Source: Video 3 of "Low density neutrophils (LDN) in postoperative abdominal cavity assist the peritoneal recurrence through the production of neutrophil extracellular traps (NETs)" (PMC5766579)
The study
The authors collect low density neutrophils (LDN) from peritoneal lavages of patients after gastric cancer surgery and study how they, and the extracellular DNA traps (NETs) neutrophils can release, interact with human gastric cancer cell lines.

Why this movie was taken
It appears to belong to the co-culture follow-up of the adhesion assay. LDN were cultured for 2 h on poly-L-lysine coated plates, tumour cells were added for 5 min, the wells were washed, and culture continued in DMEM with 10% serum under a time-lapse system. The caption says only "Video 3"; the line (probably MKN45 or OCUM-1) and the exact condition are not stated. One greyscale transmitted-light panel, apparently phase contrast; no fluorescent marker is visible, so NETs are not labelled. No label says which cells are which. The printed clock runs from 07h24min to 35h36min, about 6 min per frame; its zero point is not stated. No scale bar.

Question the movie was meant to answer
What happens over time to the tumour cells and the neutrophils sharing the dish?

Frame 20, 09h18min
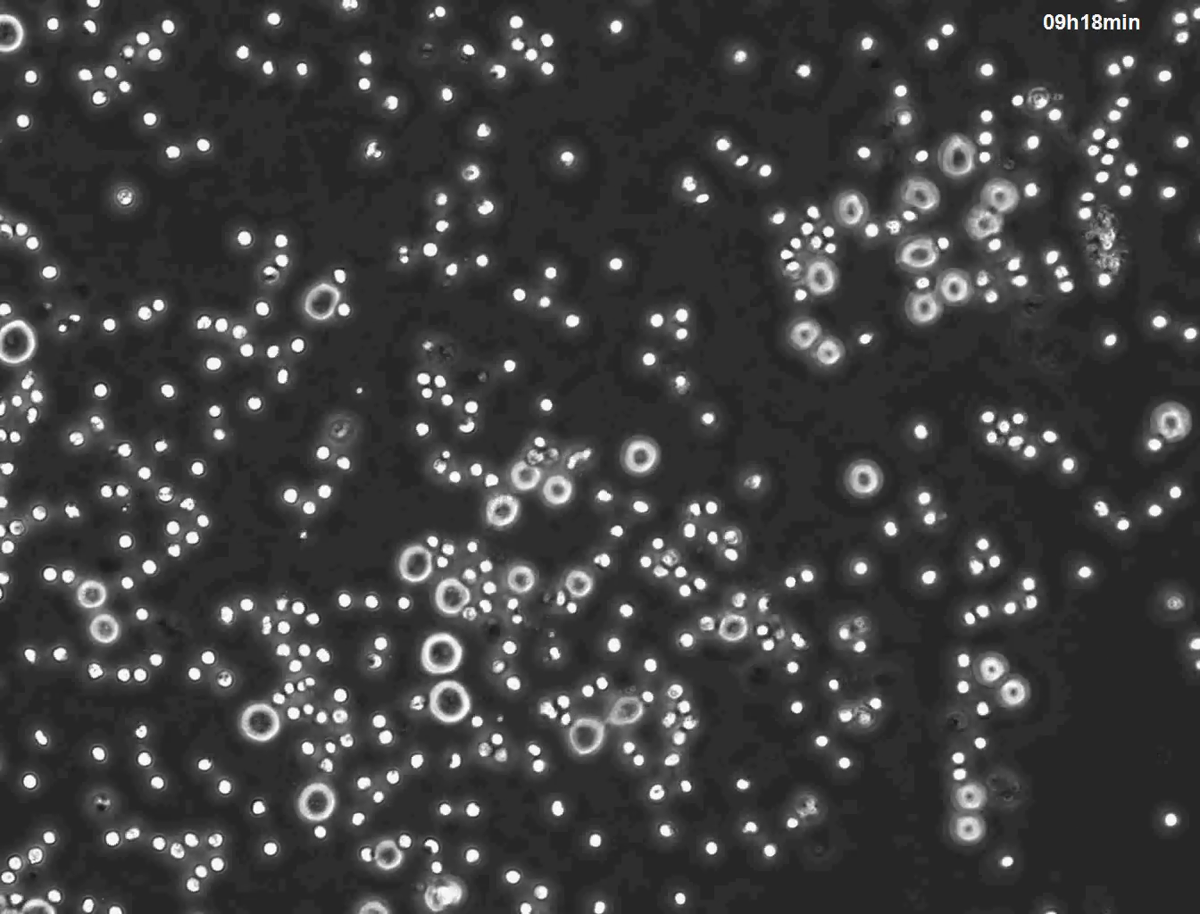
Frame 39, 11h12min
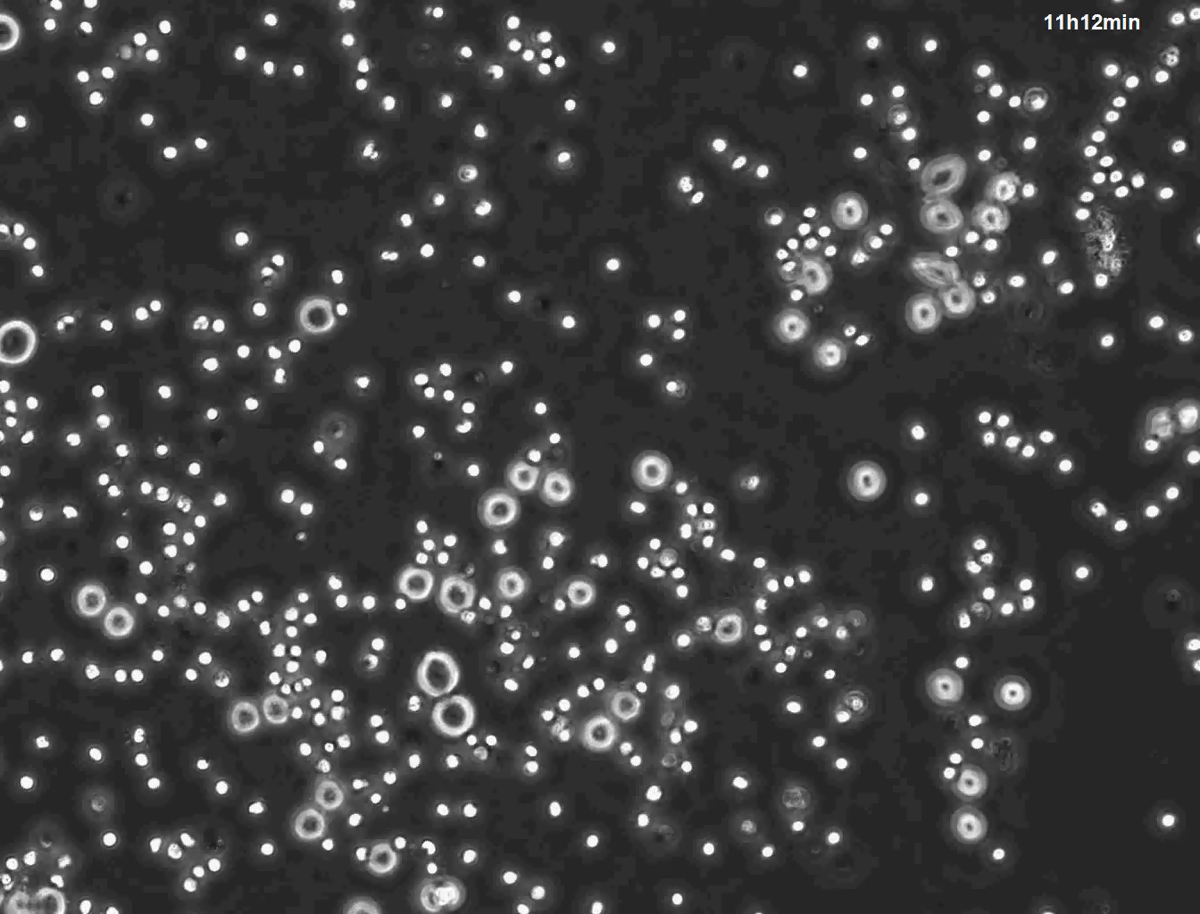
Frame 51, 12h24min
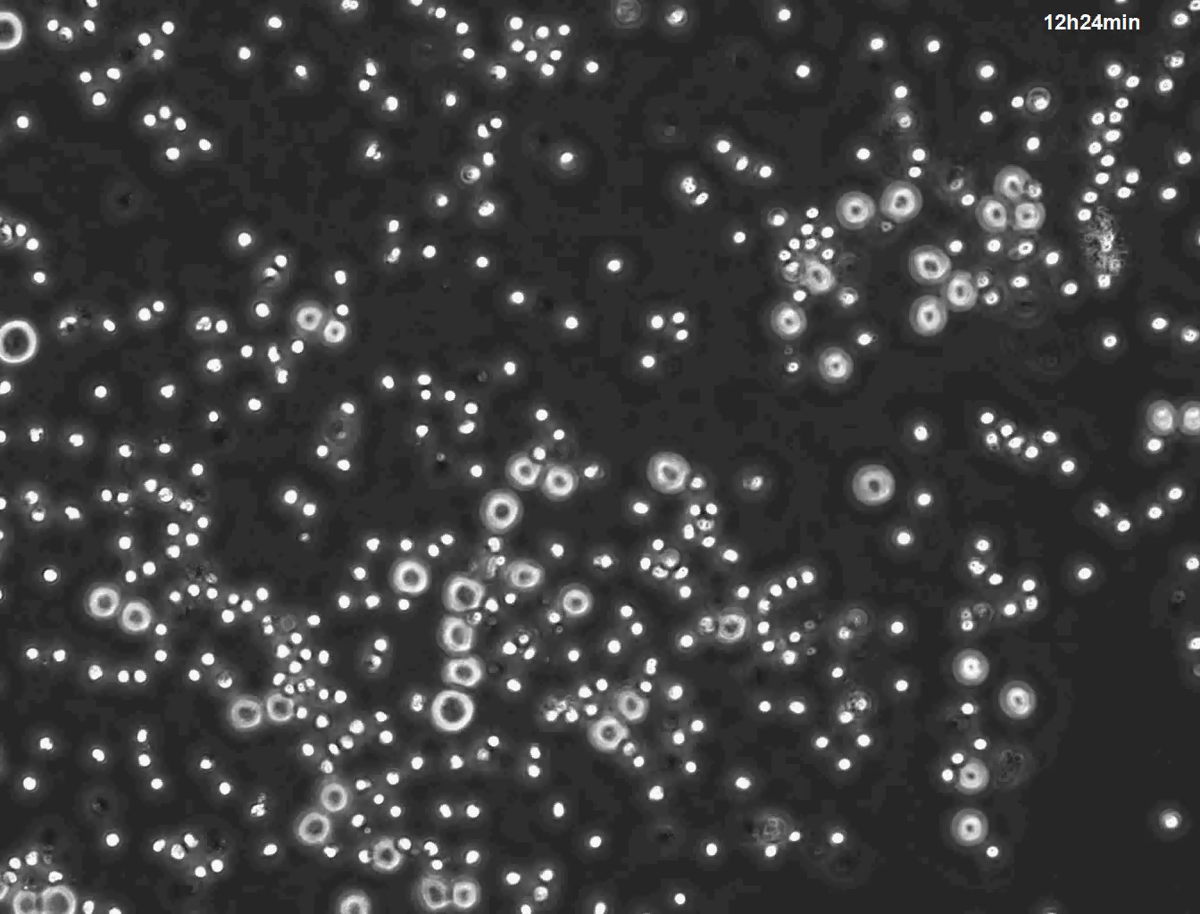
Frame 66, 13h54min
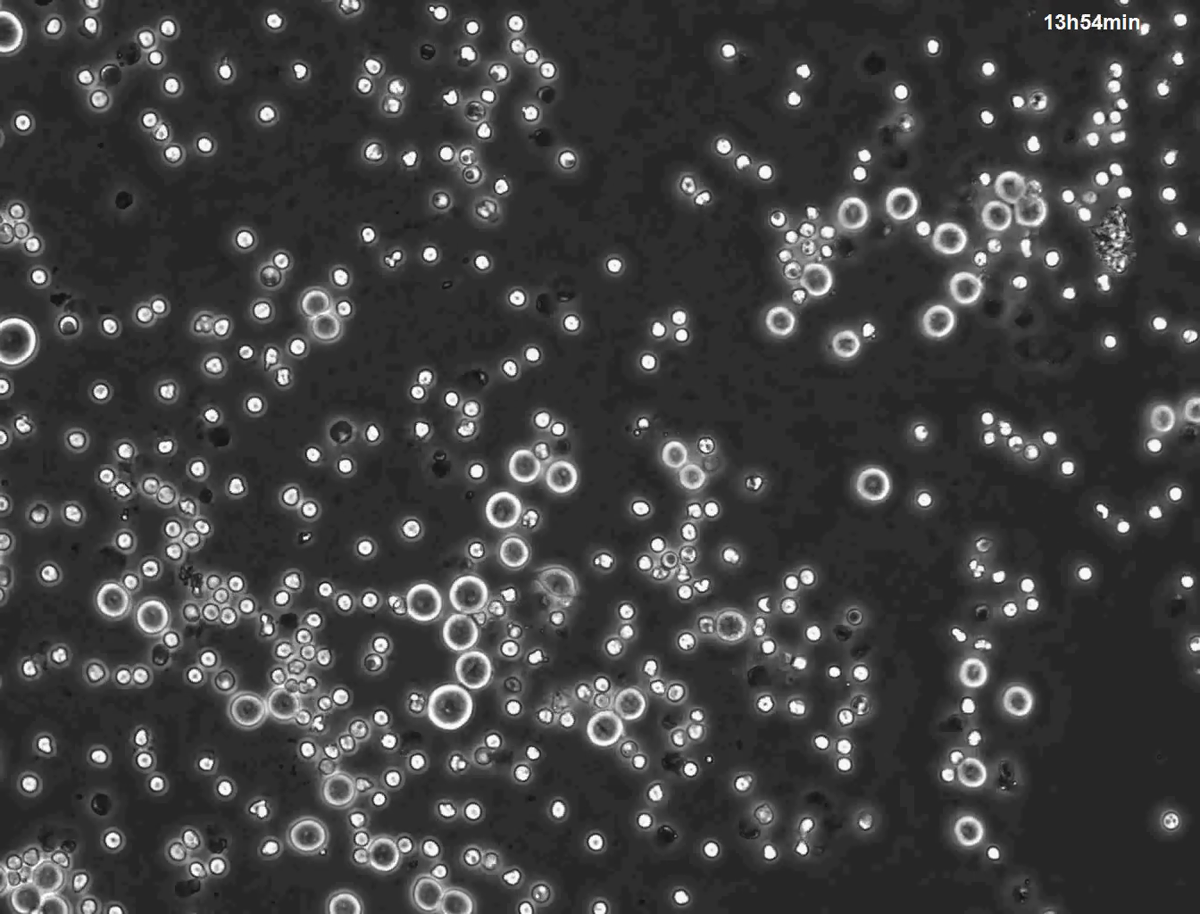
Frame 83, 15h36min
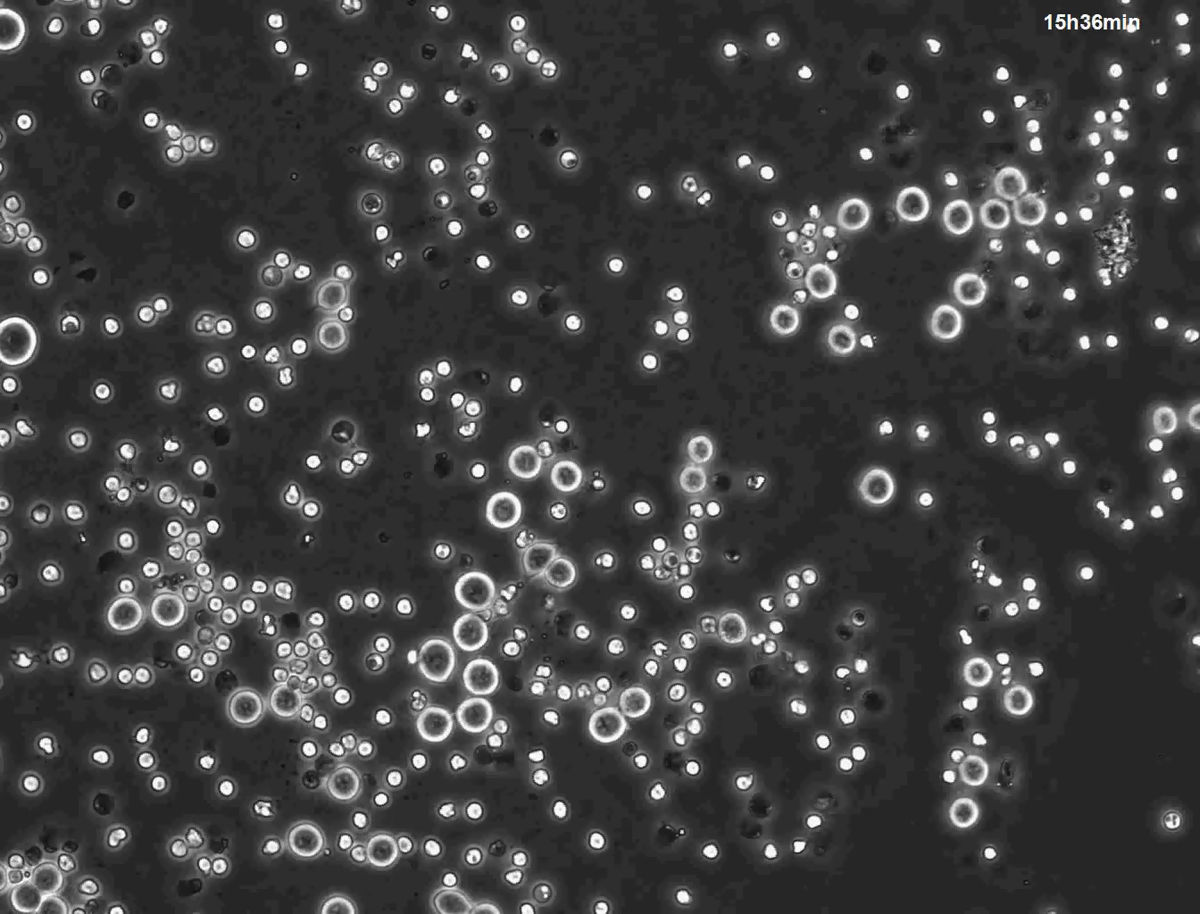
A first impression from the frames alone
Six complete tumour-cell cycles can be read from birth to division, and all last about 21 to 24 h. Seen: the lower-right upper pair is born by 07h42 and its cells divide at 31h24 and 32h06. The lower pair is born between 08h24 and 09h00 and divides at 29h36 and by 32h18. The left-hand sisters are born at 10h06 and divide at 31h00 and 32h48. Measured cycles are therefore roughly 20.6 to 24.4 h, and sisters divide within about 0.7 to 3 h of each other. This explains the late burst of divisions in the lower right: these cells were born together a day earlier, so no late stimulus from dying neutrophils is needed, which corrects the 'faster than before' reading in note 13. Inference: hand counts of about 37 to 85 over 28.2 h imply a doubling time near 23.5 h, close to the directly measured cycle, so almost no tumour cells are being lost beside dying neutrophils.

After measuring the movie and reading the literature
Six tumour cells divide after about a day
Six cancer cells sharing a dish with dying neutrophils took 21 to 25 hours from birth to division, but of 15 cells that could be timed in this one movie only 7 fit that range, 4 were quicker (17 to 20 hours) and 4 went at least 27 hours without dividing.

Not tested, and needed for any statement about cause: tumour-only cycle lengths over 40 h or more, DNase wells, NET or death labels, and a whole-field loss count.

The six cycles are real. In the nearly empty strip at lower right, one mother is cleaving at 07h30 and another at 08h36-08h42. Their four daughters can be followed with no other tumour cell near and divide at about 29h42, 31h24, 32h06 and 32h18. The left-hand sisters are born at 10h06, keep apart from the neighbouring pair, and divide at 31h00 and about 32h48. The cycles are 20.9, 21.0, 22.7, 23.6, 23.9 and 24.6 h. Frames are not repeated and jitter is small.

The late burst at lower right thus has a simple account: all 4 of 4 dividing cells were born within about 1.2 h of one another a day earlier. A late signal from dying neutrophils is unnecessary, though not excluded.

The range does not describe the field. Five further completed cycles are 16.7 and 17.8 h, 19.9 and 21.9 h, and about 17.1 h. Four cells went much longer: an isolated cell without division in 28.2 h, checked every 13-20 frames, a pair present at frame 1, judged only by counting its group, and one cell undivided for at least 26.9 h. So 7 of 15 informative cells lie in 20.9-24.6 h, 4 below and 4 above, in one movie and in a sample chosen by trackability. Completed cycles are biased short by the 28 h window.

In the 5 complete sister pairs the mean difference is 1.6 h, against 3.3 h for non-sisters among the same cells; suggestive, not tested.

The claim that almost no tumour cells are lost is not supported. The doubling-time arithmetic is right, but six chosen cycles cannot stand for the field, and my rough detector counts give a slower doubling near 27 h. I saw no clear tumour-cell lysis in the crops viewed, with edges and whole field not audited. Video 1 is too crowded and Video 2 too short to act as control.

The paper already says attached tumour cells proliferate as they do without NETs; Figure 4 and the supplement give no cycle times. The nearest opened work times leukaemia cells at 19.7 +/- 2.6 h with sister differences of 2.3 h. What remains is a small, ordinary measurement that corrects the 'faster than before' reading.

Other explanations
1. Identity swaps in the six cells: about 4%. Against: pairs isolated and continuous; swapping sisters would leave the set of lengths unchanged.
2. A uniform 21-24 h cycle across the field: under 3%. Against: 4 shorter and 4 longer of 15 informative cells.
3. A late stimulus from dying neutrophils shortens cycles: about 8%. For: the 16.7, 17.1 and 17.8 h cells have neutrophils nearby. Against: the left pair, also beside neutrophils, took 20.9 and 22.7 h. Neutrophil contact was not scored, and there is no control.
4. Neutrophil remains slow or arrest some cells: about 8%. For: the small undivided pair lies among neutrophils. Against: the clearest non-divider has few neutrophils near it. Untested.
5. Focus changes near frames 57-64 and 162-166 hid divisions: under 5% for tracked cells; the number of bodies followed is unchanged across them.

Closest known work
Nearest opened: PMC6303304 (passages): label-free phase-contrast lineages of MOLM-13 leukaemia cells, cycle 19.7 +/- 2.6 h, sister difference 2.3 +/- 2.7 h, sisters correlated. Same measurement, similar values; different cell type, no neutrophils. What is left as new is only that such times are read for 11 probable MKN45 cells beside dying neutrophils.
PMC5766579 (source, opened): same movie, same broad conclusion of proliferation; no cycle times found in what was read.
PMC4854412 (passages): MKN45 time-lapse with mesenchymal cells; no cycle length in those passages.
PMC8866499 (one Methods passage, a check, and abstract opening): NETs promote gastric cancer proliferation, bulk CCK-8 assay. This points against a simple 'no effect of neutrophils' reading.
PMC6299096 and PMC13624361 (search openings only, not opened): heterogeneous division times and possible quiescent lineages in other cancer cells.

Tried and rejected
Automatic ring detection and linking: a check returned no counts; the later version finds tumour rings but also false rings among neutrophils and breaks tracks at the focus change, so it only proposed divisions for checking by eye. No trusted whole-field lineage tree or loss count was obtained. Bottom and edge cells with births before frame 1 or ambiguous births were left out. Video 2 growth was tried as a control and is too rough and too short: detector misses clumped and spread cells at its end.

